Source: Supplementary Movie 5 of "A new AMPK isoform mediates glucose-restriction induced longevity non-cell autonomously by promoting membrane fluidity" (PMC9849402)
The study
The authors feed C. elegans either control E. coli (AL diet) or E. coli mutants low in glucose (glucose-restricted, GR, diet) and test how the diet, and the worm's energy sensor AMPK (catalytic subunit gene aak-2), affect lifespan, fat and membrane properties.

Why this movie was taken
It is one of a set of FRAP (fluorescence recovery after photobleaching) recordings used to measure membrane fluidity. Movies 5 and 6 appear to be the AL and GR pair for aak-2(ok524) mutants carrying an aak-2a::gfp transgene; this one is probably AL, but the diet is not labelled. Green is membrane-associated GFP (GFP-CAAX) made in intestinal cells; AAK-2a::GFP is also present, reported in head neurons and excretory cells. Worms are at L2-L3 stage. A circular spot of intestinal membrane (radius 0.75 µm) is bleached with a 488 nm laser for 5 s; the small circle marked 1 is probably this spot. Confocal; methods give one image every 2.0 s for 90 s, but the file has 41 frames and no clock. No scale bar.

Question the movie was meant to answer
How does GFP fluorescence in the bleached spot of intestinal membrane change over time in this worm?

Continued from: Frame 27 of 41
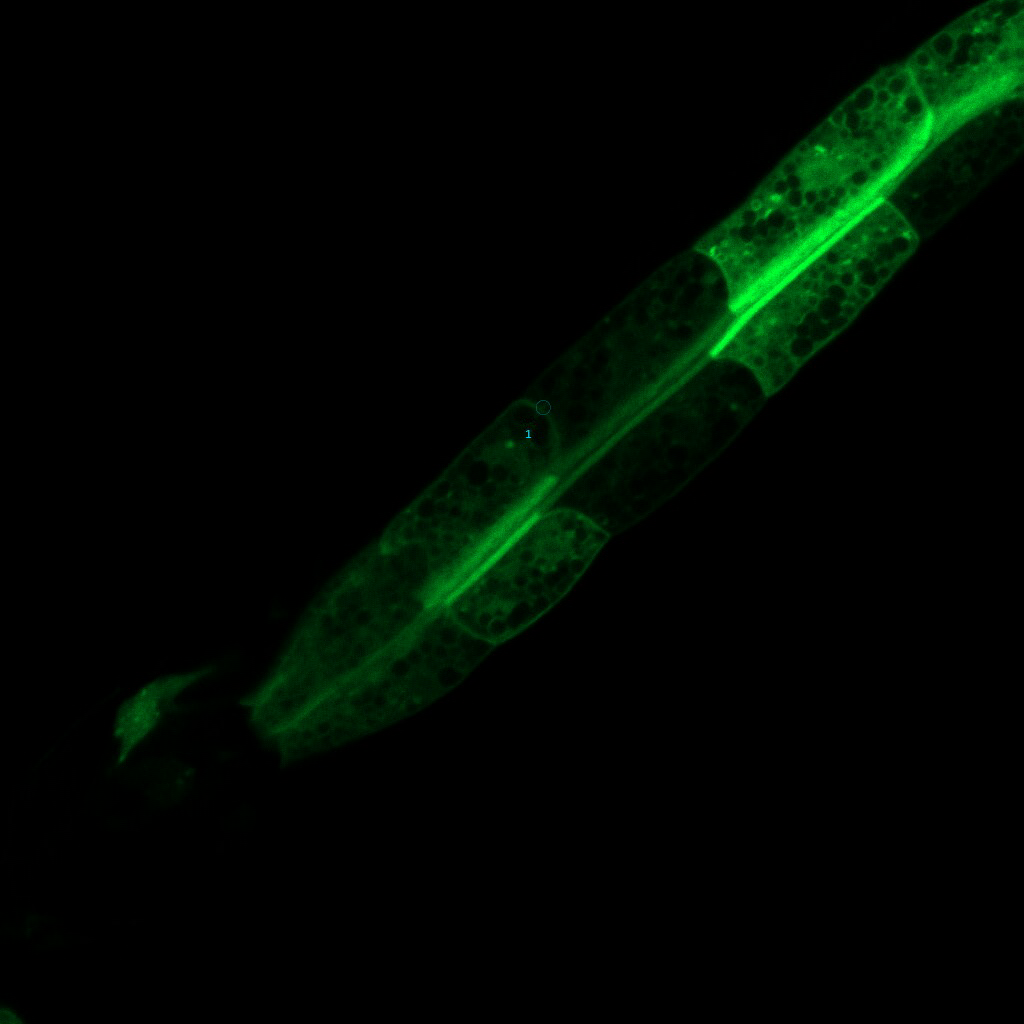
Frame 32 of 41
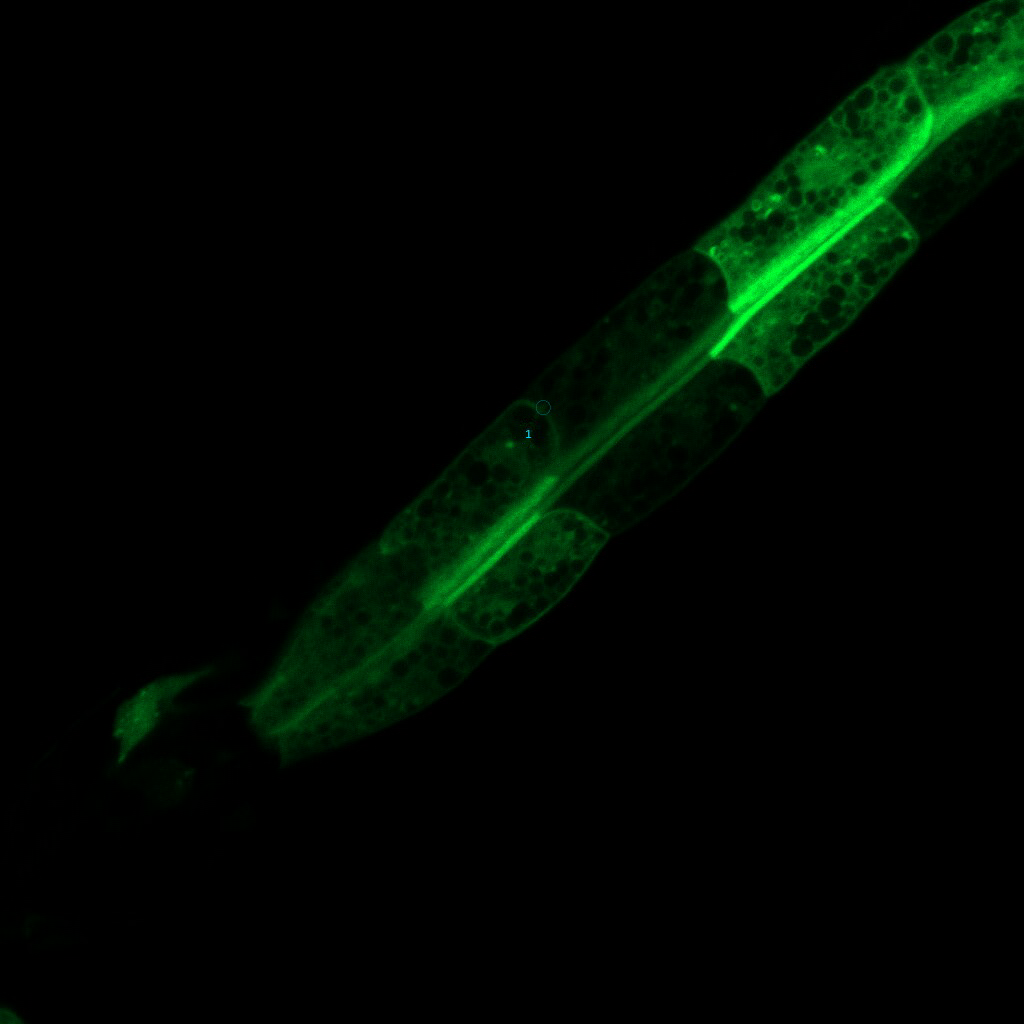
The two bleached cells are close to their plateau. About 50 s after the first bleached image, if frames are 2 s apart, the lateral border followed along its own path holds about 60 to 70% of its pre-bleach signal, up by only 2 to 3% of the original over 10 s. Arrivals and departures of GFP-CAAX at the border are probably nearly balanced, although slow scanning loss could hide a small further gain.

The border has also kept creeping toward the moderately labelled cell, by roughly 0.2 to 0.4 µm in total since the bleach, and now lies at the edge of the fixed circle. Signal inside the circle therefore stays flat or slips slightly even though the membrane itself does not lose reporter. Most other cell outlines hold their places, so this is a local bend, perhaps a response to the intense light or slow tissue relaxation.

The small ring in the dimmer bleached cell is still distinct and has not moved, which favours a lasting organelle with labelled membrane. In the facing cell across the lumen, the round bodies keep their GFP-lined outlines with only slight shifts.

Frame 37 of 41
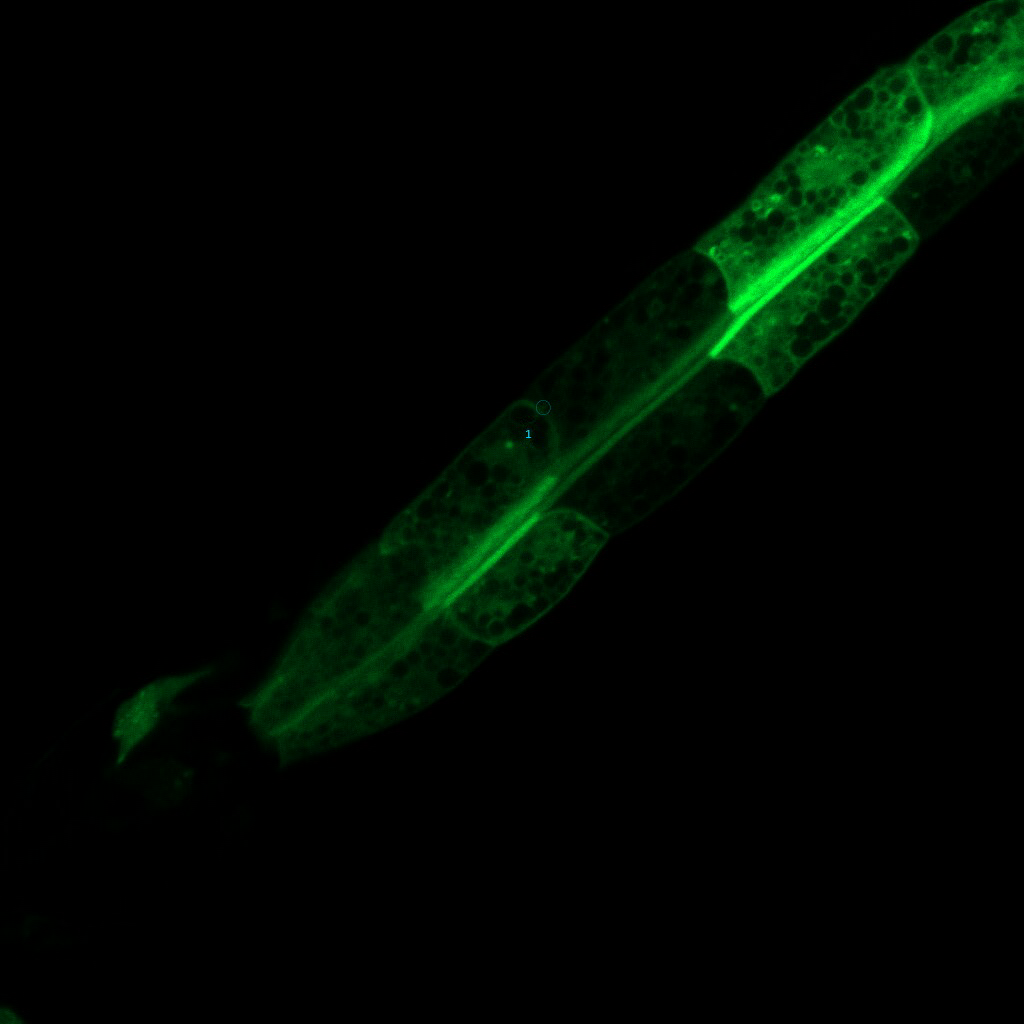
The two bleached cells are now at a plateau. About 60 s after the first bleached image, if frames are 2 s apart, the lateral border holds about 60 to 70% of its pre-bleach signal, and any change over the past 10 s is within flicker. Cytoplasm near and far from the spot in the moderately labelled cell has converged to roughly 70 to 75% of its starting level, which fits reporter that has nearly finished mixing. The dimmer cell remains less even, at about half close to the spot and two thirds or more farther away, so its mixing is slower or less complete, or unlabelled bodies crowd the region. This late stretch adds little about membrane fluidity. Neighbouring cells keep their sharp reporter steps.

In the dimmer bleached cell, the small GFP ring far from the circle stays distinct in the same place. That points to a lasting organelle with labelled membrane and modestly strengthens the case for an internal membrane pool, though its identity is unknown and AAK-2a::GFP cannot be excluded as a source. In the facing cell, unlabelled bodies shift only a little.

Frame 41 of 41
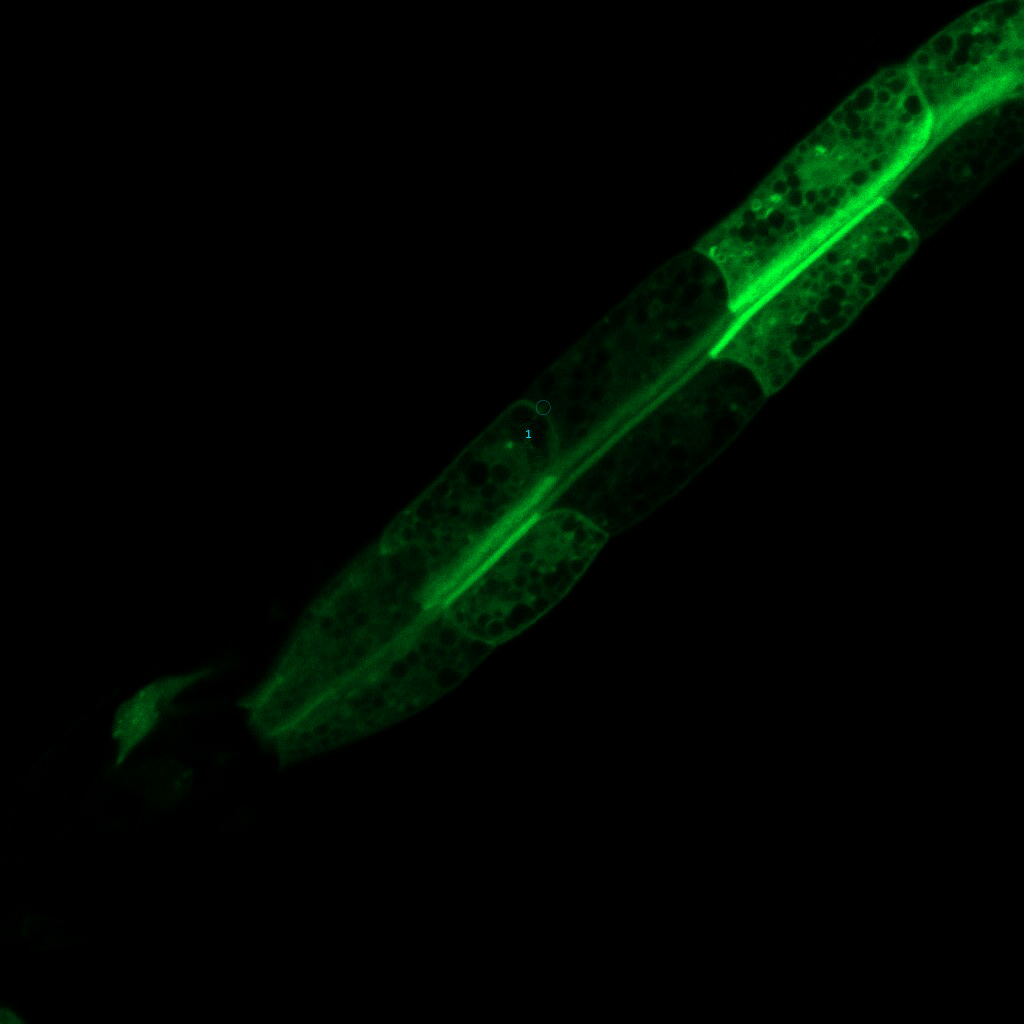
The two bleached cells finish the recording at the plateau. About 68 s after the first bleached image, if frames are 2 s apart, the lateral border is a thin continuous arc with about 60 to 70% of its original signal, now at the edge of the circle after creeping toward the moderately labelled cell. Over the whole movie, this membrane lost about nine tenths of its GFP-CAAX abruptly, regained about half of the original amount as intact reporter moved in, fast at first and then slowly, and levelled off. Averaged over the visible section, the two flanking cells also end at about 60 to 70%, so the border has returned to roughly the level its cells can now supply. That shows much of the reporter is mobile, and the deficit cannot be read as an immobile fraction. Without measurements from many worms and the partner diet, this worm alone cannot show an effect of diet or AMPK on fluidity.

The small ring in the dimmer bleached cell is still there. In the strongly labelled cells farther along the gut, unlabelled bodies largely keep their places, with only slight shifts.

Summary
Intestinal cells carry GFP-CAAX, probably anchored in the cytoplasmic leaflet of their membranes. It is densest along the brush border facing the lumen and thinner on lateral borders. Frames 1 to 6 are baseline, about 10 s at a nominal 2 s per frame, with mild fading throughout the gut. By frame 7, bleaching had removed about nine tenths of the GFP from the circled lateral border, and about half of it as far as roughly 5 µm away in both adjoining cells. Reporter then flowed back from intact parts of those cells. The border was discernible at the next image (frame 8), at a little over 40% of its original signal by 10 s (frame 12), just over half by 20 s (frame 17), and 55 to 65% by 30 s (frame 22). Small gains continued until about 50 s (frame 32), and the border then stayed at about 60 to 70% to the end at 68 s. Visible sections of the two flanking cells averaged about the same level by then. Much of the reporter is therefore mobile, and the finite supply left in each cell probably sets the plateau.

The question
GFP in the target membrane falls abruptly, returns partly, and then levels off. Followed along the border, half of the rise takes about 8 to 10 s if frames are 2 s apart, with a slow tail until about 50 s. Scanning loss in distant cells is only about 7% after the bleach and does not explain the deficit. The border also creeps about 0.3 to 0.5 µm out of the fixed circle toward the moderately labelled cell, so the late signal inside the circle falls slightly although the membrane's does not, and it understates recovery. In earlier work with the same kind of reporter, an example worm recovered fully within 30 s (PMC4833288). Wide bleaching and cytoplasmic exchange keep this rate from being a pure fluidity measure, and one unlabelled-diet worm shows no diet or AMPK effect.

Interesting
Neighbouring gut cells keep sharply different reporter levels throughout. This probably reflects transgene loss or silencing in some cells, without visible transfer of GFP between cells. I am confident of the pattern but not the cause. A single-copy insertion with a second marker from the same promoter would test it.

The cell facing the dimmer bleached cell across the lumen loses a little over a tenth of its signal at the bleach and about a third by the end, twice the loss of a similarly dim cell farther along. Mixing with parts bleached out of the image plane is a likely cause, but only a guess. Imaging a stack before and after the bleach would test it.

A bright punctum in the moderately labelled cell, beside the bleached zone, drops to about half at frame 7, as the cytoplasm around it does, then climbs slowly to about two thirds by the end. It could be an endosome or other compartment that was partly bleached and exchanges reporter with the cytoplasm. Confidence is moderate. Bleaching it alone, with RAB-5 or RAB-7 markers, would help.

Cytoplasm refills alongside the border while distant cytoplasm in the same cells declines, so a soluble or internal-membrane pool probably feeds it. The redistribution is clear, but the route is uncertain. Repeatedly bleaching distant cytoplasm while watching the border, and varying spot size, could separate exchange from lateral diffusion.

